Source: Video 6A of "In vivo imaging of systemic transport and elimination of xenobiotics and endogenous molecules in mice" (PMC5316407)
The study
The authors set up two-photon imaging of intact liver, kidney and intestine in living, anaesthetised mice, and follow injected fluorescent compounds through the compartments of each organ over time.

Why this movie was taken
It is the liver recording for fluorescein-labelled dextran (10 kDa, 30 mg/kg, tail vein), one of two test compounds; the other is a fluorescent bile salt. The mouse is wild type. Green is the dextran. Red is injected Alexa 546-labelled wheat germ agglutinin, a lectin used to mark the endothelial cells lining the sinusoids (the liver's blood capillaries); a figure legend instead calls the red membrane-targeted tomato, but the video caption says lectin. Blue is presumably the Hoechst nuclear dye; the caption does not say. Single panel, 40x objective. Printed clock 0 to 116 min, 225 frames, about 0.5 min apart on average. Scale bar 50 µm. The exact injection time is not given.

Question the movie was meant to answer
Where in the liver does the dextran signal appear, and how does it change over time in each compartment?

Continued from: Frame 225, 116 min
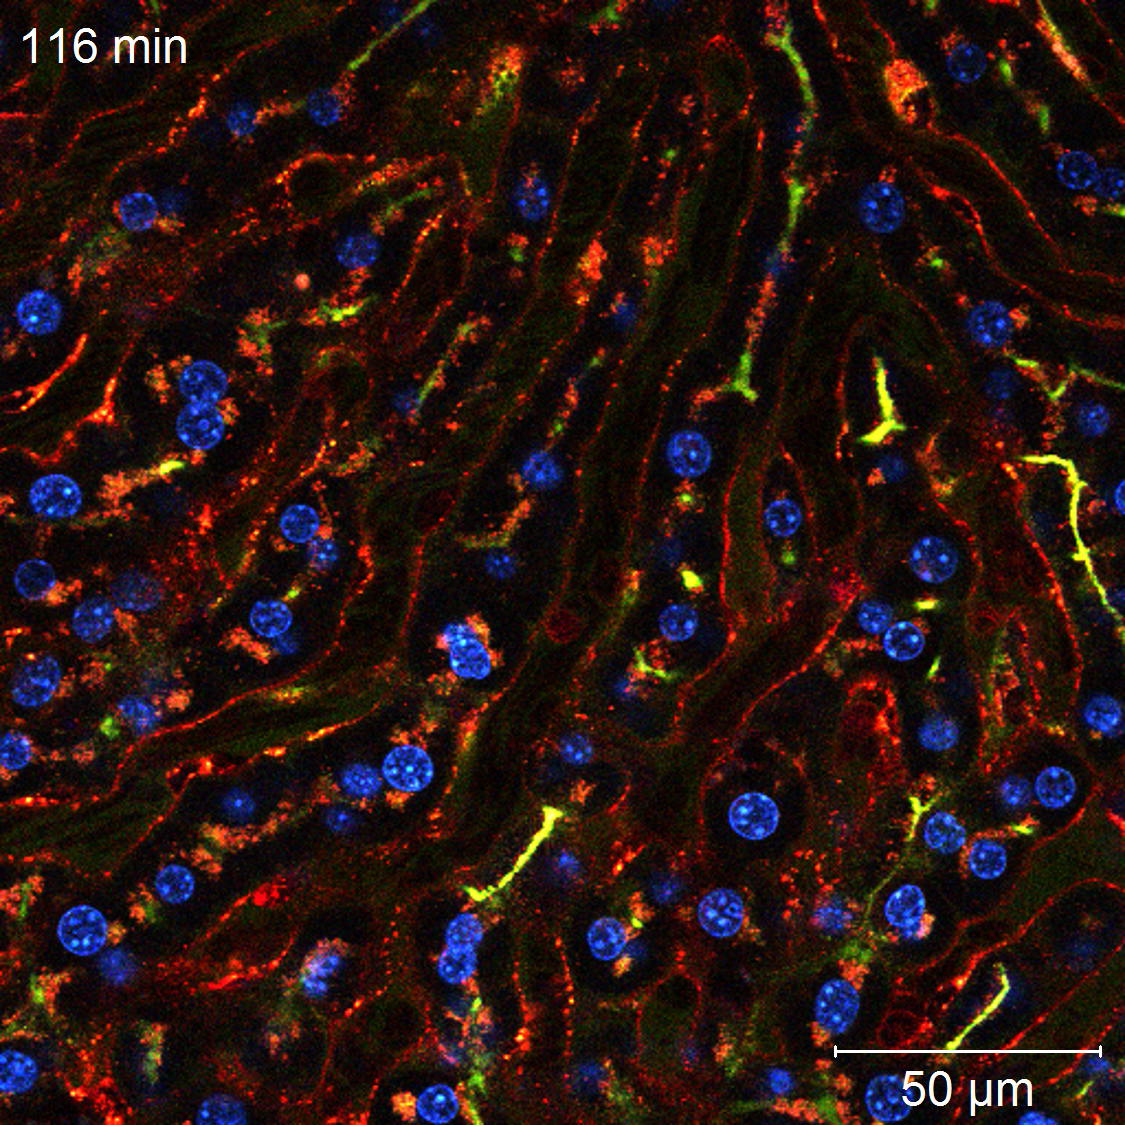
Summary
Liver sinusoids deliver plasma through a fenestrated endothelium to hepatocytes, which secrete bile into canaliculi between neighbouring cells. No clear dextran was visible at 0 min. It filled most sinusoids by about 1 min, with erythrocytes excluded as dark shapes, and spread into fine spurs between hepatocytes, probably the space of Disse and its recesses. Plasma signal held level to about 2 min, rose again by roughly a quarter to a peak near 4 min, and then declined smoothly: already visible by 5 min, well below the peak at 10 min, and leaving a faint pool at 116 min. The loss of sinusoids at 8 min was a depth shift. Renal filtration probably drove most of the decline; the kidney is not imaged here, but in what is, by file order, the paper's kidney recording of dextran, tracer appears in Bowman's space within about 2 min. Wall spots along sinusoids stood out from about 9 min and kept dextran as plasma faded, consistent with endocytosis by endothelial or Kupffer cells. Granules within hepatocytes gained dextran signal from about 14 to 18 min. Strands appeared in canalicular positions from about 35 min, outshone plasma by 49 min and were branched by 64 min. Cytoplasm between the granules stayed nearly dark.

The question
The movie answers this partly. It clearly shows rapid sinusoidal filling (0 to 4 min) and gradual plasma loss (4, 31 and 116 min). It also supports a late rise in bile canaliculi: strands are absent at 31 min, convincing at 49 min and bright and branching at 116 min. Without a canalicular marker, that identification rests on shape and position. The delay contrasts with what is, by file order, the bile-salt recording, where hepatocyte cytoplasm fills by about 3 min and canaliculi are bright by 22 min. Entry into the space of Disse is likely but barely resolved at 4 min. The route to bile is not shown: granules gaining signal before canaliculi makes transcytosis or lysosomal discharge plausible, while freed fluorescein could give the same canalicular signal. Shifting focus, display saturation near the plasma peak and an unknown injection time limit kinetics.

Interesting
1. The lectin-marked endothelium changes from mostly smooth lines at 0 min to beaded lines at 116 min, while granules in the lectin channel come to cover about seven times more of the hepatocyte plates, and their dextran signal at matched lectin brightness doubles. Endothelial cells and hepatocytes may endocytose both tracers. Endothelial lectin gave no dextran-channel signal before injection, so bleed-through from lectin is an unlikely cause, but growing autofluorescence is not excluded. Confidence is high for the change, low to moderate for the route. Lysosomal labelling, a lectin-free control and a lectin-only control would separate uptake from autofluorescence.

2. Round, lectin-rimmed bodies linger in sinusoids, sometimes beside cell-free plasma (4, 8 and 31 min). One stayed at a branch mouth for several minutes, then slid about 20 µm and lodged again; others crept at 3–5 µm/min. They may be leukocytes that temporarily hold back erythrocytes. Confidence is moderate. Labelled neutrophils, monocytes and Kupffer cells, with fast line scans of flow, would test this; sham-operated and lectin-free controls would address induced adhesion.

3. Canalicular signal is uneven at 116 min: bright branches coexist with plates showing mainly granular clusters. Hepatocytes may differ in transport, perhaps by zone, but depth could explain it. Confidence is low. Z-stacks with canalicular and zonal markers would test this.

